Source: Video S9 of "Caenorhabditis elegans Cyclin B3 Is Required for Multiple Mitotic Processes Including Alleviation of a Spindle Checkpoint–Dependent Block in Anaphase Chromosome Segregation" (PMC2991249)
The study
The authors deplete CYB-3 from early C. elegans embryos by feeding the mothers bacteria that express double-stranded RNA, film the first cell division, and test how CYB-3 relates to the spindle assembly checkpoint and the motor dynein.

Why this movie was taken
It is a comparison condition for embryos depleted of both CYB-3 and MDF-1, the worm Mad1 checkpoint protein. Here only mdf-1 is targeted; the mdf-1 RNAi bacteria were diluted with control (empty vector) bacteria to match the double RNAi. One one-cell embryo from a treated OD57 hermaphrodite is filmed by spinning disk confocal. GFP::alpha-tubulin (green) marks microtubules; mCherry::histone H2B (red) marks chromosomes. Single panel. The methods give one image every 30 s with 1 µm z-sections; playback is 2.5 frames/s. No clock or scale bar is visible in the two frames seen.

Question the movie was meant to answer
How do the spindle and chromosomes behave during the first mitosis, and how long does each stage take, when MDF-1 alone is depleted?

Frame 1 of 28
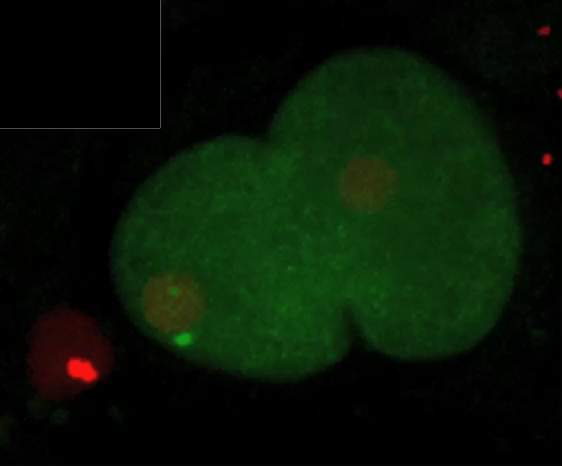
This is a *C. elegans* zygote shortly before its first mitosis, with the maternal and paternal genomes still in separate pronuclei. The sperm supplies the centrioles, so the pronucleus near one pole, with two tubulin-rich centrosomes beside or over it, is the paternal one and marks the posterior. The maternal pronucleus has no centrosome and lies in the other half of the cell. A deep constriction between them is the pseudocleavage furrow, made by actomyosin contraction during polarisation; it is not cytokinesis and normally relaxes.

Normally the pronuclei meet, the centrosomes build a spindle, and kinetochores attach to it. MDF-1 at unattached kinetochores helps generate the signal that restrains the anaphase-promoting complex, delaying chromosome separation. Unperturbed early embryos depend little on this brake: in other work, depleting MDF-1 (MAD-1) alone left embryos viable [PMC5818066]. Depleting it alone therefore tests whether division and its timing stay near normal, as the reference for embryos also lacking CYB-3.

For now the zygote is in interphase or early prophase: histone H2B is diffuse in both pronuclei, without distinct condensed chromosomes. The fine threads over the paternal pronucleus are probably centrosomal microtubules, though early chromatin threads are possible. There is no spindle yet, so MDF-1 loss cannot be judged.

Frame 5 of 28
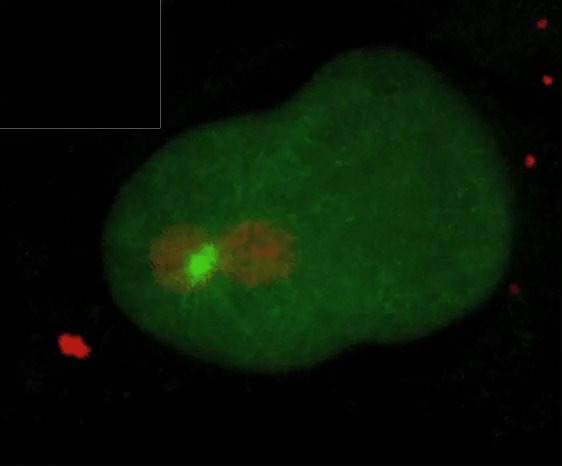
The maternal pronucleus has crossed the zygote to join the paternal one in the posterior half, over about two minutes if each frame is one 30 s acquisition. It speeds up as it approaches and looks elongated just before contact, perhaps because it is pulled or because it moves during the z-stack. In other work on this embryo, dynein on the nuclear envelope walks along centrosomal microtubules toward the asters, which would account for the pull and the acceleration. Dynein-driven transport therefore appears to work with MDF-1 targeted.

The centrosomes mature meanwhile: their GFP::tubulin foci enlarge and brighten, and by contact short microtubules radiate from them. They now lie at the junction of the pronuclei, close together or overlapping in projection. The pseudocleavage furrow relaxes, confirming that it was not cytokinesis.

H2B is becoming patchy, most clearly in the maternal pronucleus, so chromosomes are probably condensing in prophase. No spindle exists yet, so checkpoint loss still cannot be judged.

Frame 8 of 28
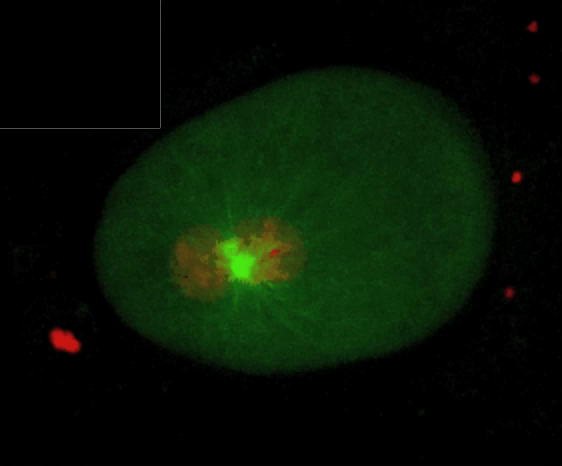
The joined pronuclei and their centrosomes have begun moving as one unit from the posterior toward the cell centre. They do not go straight there: in the first 30 s after contact both pronuclei shift slightly back toward the posterior pole, by about 2-3% of cell length, while closing a little more tightly on each other. They regain that ground over the next 30 s and then advance about 6% of cell length in the last 30 s. The brief step back may reflect the two pronuclei being drawn together under tension, or the cell changing shape as its furrow relaxes. In other work on this zygote, dynein pulling on the long astral microtubules drives centration. The asters here now extend long fibres toward the anterior, consistent with that, though motor activity itself is not visible.

The two centrosomes sit in the groove between the pronuclei, distinct at first and touching again in projection at the end. Their unequal brightness and close spacing suggest that the line joining them runs largely through the depth of the stack. They have yet to line up along the long axis.

H2B gathers into coarser clumps, clearest in the maternal pronucleus, so condensation is advancing through prophase. Both pronuclei remain separate and rounded, with no spindle. The pseudocleavage furrow has disappeared, leaving a smooth ovoid cortex. MDF-1-targeted prophase shows no obvious defect so far, but the checkpoint question remains open.

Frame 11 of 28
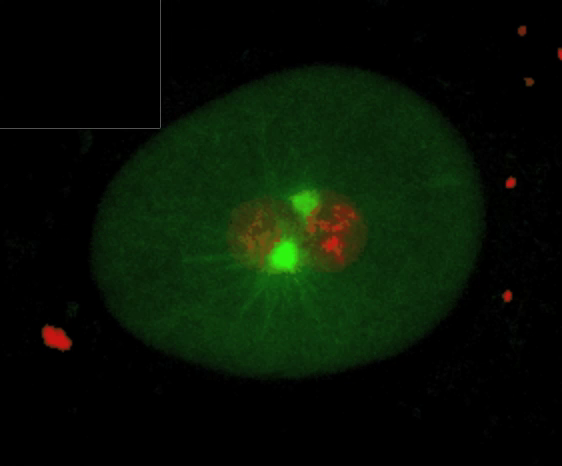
The zygote is finishing centration: the joined pronuclei and centrosomes reach roughly the middle of the cell in about 90 s. They move fastest midway through this interval and then slow, as expected if opposing forces on the two asters come closer to balance. That is probably dynein pulling along microtubules, now visible as long rays from the brighter centrosome toward the cortex.

The centrosomes come to lie at opposite ends of the groove between the pronuclei, and their projected spacing rises to about 14% of cell length. Much of this is probably the centrosome pair turning out of the depth of the stack rather than moving apart: one centrosome is still dimmer, and in the study's control embryo the pair already sits about 20% of cell length apart from pronuclear meeting onward. Their axis lies mostly across the cell, but in the last 30 s it tilts by roughly 20°, one centrosome moving anteriorly. This is probably part of the rotation that aligns the future spindle with the long axis.

In the maternal pronucleus, H2B resolves into bright rods and clumps against a darker nuclear interior, so condensation is well advanced. The paternal chromatin is fainter and finer, perhaps because of depth or a real lag. Both pronuclei keep round outlines, suggesting their envelopes still separate chromosomes from centrosomal microtubules. MDF-1-targeted prophase still looks orderly, but this is before its checkpoint role can be tested.

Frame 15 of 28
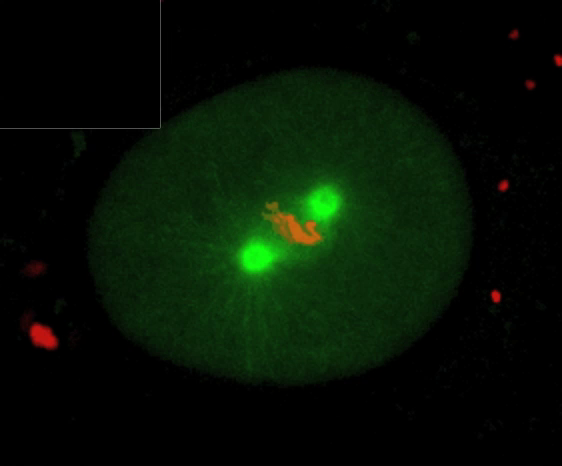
The zygote enters mitosis proper: the pronuclear envelopes become permeable and the two parental genomes come together on one spindle. The maternal H2B first sharpens into short rods while the diffuse H2B around them dims slightly. Over the next 30 s the diffuse nuclear H2B and round pronuclear outlines vanish, marking envelope breakdown, and tubulin signal rises above the cytoplasm among the chromosomes. Within about another 60 s both sets converge into an uneven band between the centrosomes, probably through kinetochore capture and motor forces. A few chromosomes, probably paternal, still protrude at its posterior-side end, so this is late prometaphase. The paternal set's earlier faintness did not prevent it from joining.

The poles' projected spacing grows by about 40%, to about 20% of cell length. Most of the increase comes before the outlines vanish, when the pair is probably still turning out of depth, so true separation is likely smaller. Their axis turns about 30° toward the long axis, completing much of the rotation, probably by cortical dynein pulling on astral microtubules.

Unattached kinetochores now make MDF-1's checkpoint role relevant. Chromosomes congress with it targeted, and no sister separation is visible, so there is no sign yet of premature anaphase.

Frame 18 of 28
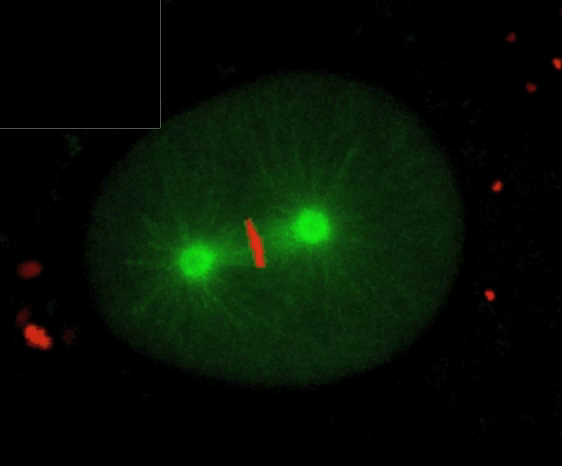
The zygote completes congression and reaches metaphase. Within 30 s the ragged chromosome band, including the trailing chromosomes at its posterior-side end, closes into a bar, only about 1.5 min after envelope breakdown. Over the next minute the plate holds and thins a little further, midway between the poles, as expected if sister kinetochores attach to opposite poles and the forces balance. MDF-1 depletion therefore does not visibly prevent alignment, and the sisters stay together for about a minute once aligned.

The spindle lengthens by about 40%, a little over half of it in the first 30 s, and turns about 20° closer to the long axis. The whole spindle also shifts posteriorly before any sister separation, fastest in the last 30 s. In other work, PAR polarity strengthens cortical dynein pulling at the posterior through GPR-1/2 and LIN-5, which probably explains this shift and prepares for unequal division.

H2B still forms one plate, roughly 2.5 minutes after envelope breakdown at 30 s per frame. Chromosomes thus align before anaphase with MDF-1 targeted; anaphase timing remains to be seen.

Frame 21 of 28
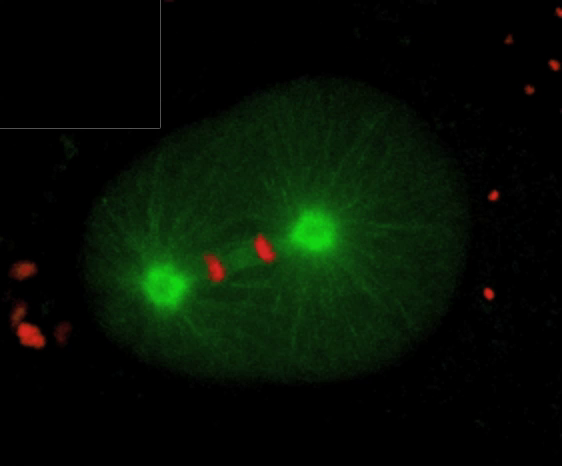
The zygote enters anaphase: the metaphase plate opens into two closely apposed sheets within 30 s, and the sister sets then move apart as parallel bars with no visible lagging chromatin or bridge. This implies that APC/C-activated separase has cut cohesin. Sisters split about 3 min after envelope breakdown and only after alignment. The study's control embryo takes about 2.5 min, so MDF-1 targeting shows no premature anaphase here, though one embryo of each cannot reveal a small change.

The spindle lengthens by roughly 40%, fastest in the middle 30 s, while chromosome-to-pole distance shortens only by about a tenth, early on. Separation is thus mainly anaphase B. Nearly all the outward movement is by the posterior pole, which also swings to one side and then back past its starting line, as expected from stronger posterior cortical pulling, probably by dynein.

Tubulin persists between the chromosome sets as a central spindle. The centrosomes broaden, perhaps spread by cortical pulling, and the cortex flattens on one side, possibly the first sign of furrowing.

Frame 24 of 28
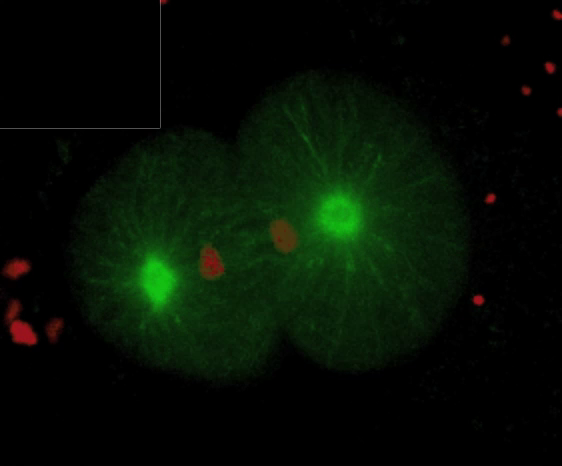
The zygote leaves mitosis and begins dividing into AB and P1. Shallow cortical indentations deepen into a furrow from both sides, mostly over the last 60 s, confirming the earlier flattening as the first ingression. It is probably driven by a RhoA-dependent actomyosin ring, but the daughters remain broadly connected.

Anaphase B continues: the spindle lengthens by another 20-25%, now mainly through the anterior pole. The chromosome sets trail their poles slightly, with chromosome-to-pole distance growing by roughly a tenth. Other work on this embryo also finds chromosomes shifting away from the poles in late anaphase, and links this to tension within the spindle [PMC12621997]. The posterior pole rocks sideways once more, then settles. Its centrosome flattens across the spindle axis while the anterior one stays round, probably reflecting unequal cortical pulling. The compact central spindle loosens into fainter fibres.

H2B stays compact at first, then spreads into dimmer ovals in the last 30 s, as expected if chromatin decondenses and envelopes reform. The AB set looks more uniform than the clumpy P1 set, perhaps from a timing difference or depth. No chromatin bridge is visible, so segregation and mitotic exit proceed with MDF-1 targeted.

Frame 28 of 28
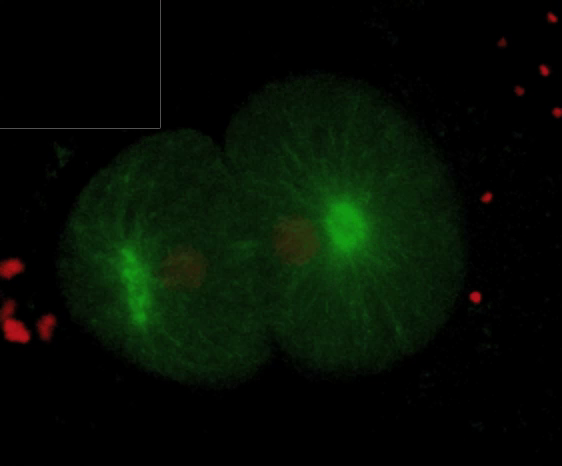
AB and P1 complete mitotic exit and rebuild interphase nuclei. H2B spreads into smooth round nuclei with roughly two to three times the projected area, dimming as expected when chromatin decondenses and nuclei swell by import. P1 stays clumpy for another 30 s, then matches AB, so its lag was brief if not due to depth.

The P1 centrosome stretches into a dim, patchy bar across the former spindle axis, mostly in the last 60 s, while AB's stays compact. In other work, cortical dynein tears the posterior pericentriolar material as mitotic kinase activity falls, which probably explains this. Each nucleus now abuts its centrosome.

The furrow notches narrow into clefts, and a short tubulin streak appears between them, probably the midbody's bundled central-spindle microtubules. Without a membrane marker, complete closure cannot be confirmed.

MDF-1 targeting alone thus permits orderly segregation, consistent with little need for this checkpoint in an unperturbed first division; knockdown is not measured here.

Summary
In this zygote, microtubules from the sperm-derived centrosomes gather two parental genomes, segregate them and position the division plane; dynein probably supplies much of the pulling. Times are from the first frame, assuming 30 s per frame. The maternal pronucleus reached the paternal one by about 2 min; the pair stepped back slightly, then moved forward. The joined pronuclei were near the cell centre by 5 min, as their chromosomes condensed and the centrosome axis turned. The envelopes became permeable at about 6 min. Both chromosome sets shared one spindle by 7 min, formed a plate by 7.5 min and held it to 8.5 min, as the spindle shifted posteriorly. Sisters separated at about 9 min, as expected if APC/C-activated separase cut cohesin, and moved apart mainly by spindle elongation. A furrow was deepening by 11.5 min, when H2B began to spread. By 13.5 min AB and P1 had round interphase nuclei and a probable midbody between them, though membrane closure could not be confirmed.

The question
The movie answers this for one embryo. The spindle is bipolar (frame 15), chromosomes align (frames 16–18), sisters separate without visible lagging chromatin or bridges (frames 19–21), and nuclei reform (frames 24–28). Approximate durations, each uncertain by about 30 s, are 1.5 min from envelope breakdown (frame 13) to a plate, 3 min to sister separation, and another 2.5 min to H2B spreading. The study's control embryo (Video S5, 30 s per frame by its own clock) takes about 1, 2.5 and 2–2.5 min by the same criteria, so nothing is shortened. Other work times breakdown to anaphase in normal zygotes at about 130–200 s [PMC3411242, PMC5818066], and finds *mdf-1* null embryos significantly later, not earlier [PMC3411242]. One embryo of each kind, without a knockdown measurement, cannot exclude small timing changes. Nor does it test the checkpoint under spindle damage.

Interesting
1. The paternal chromatin looked fainter and finer than the maternal in prophase (frames 6–11), and the last chromosomes to join were probably paternal. The control embryo also shows maternal H2B clumping first, so this probably does not depend on MDF-1. Sperm chromatin may condense later, or have loaded less maternal mCherry::H2B. Confidence is moderate in the lag and low in the cause, because depth also affects brightness. Measure full z-stacks with parent-specific histone tags.

2. Spindle elongation changed hands: the posterior pole did nearly all the moving to frame 21, then mainly the anterior pole to frame 24. The control shows the same order. Posterior pulling may weaken as that pole nears the cortex, leaving anterior pulling or central-spindle pushing to dominate. Confidence is high in the sequence and low in the cause. Cut the central spindle or one aster by laser at each stage, or deplete GPR-1/2.

3. The P1 centrosome became a patchy bar while AB's stayed compact (frames 24–28). Other work describes this asymmetry as normal and shows that cortical pulling through GPR-1/2 speeds the break-up of pericentriolar material [PMC5829501, PMC13643532]. Weaker posterior material could also contribute. Confidence is high in the shape and moderate in pulling as the cause. Follow SPD-5 with and without GPR-1/2 or LIN-5, using a tag that permits flattening, because some GFP tags on SPD-5 prevent it [PMC13643532].

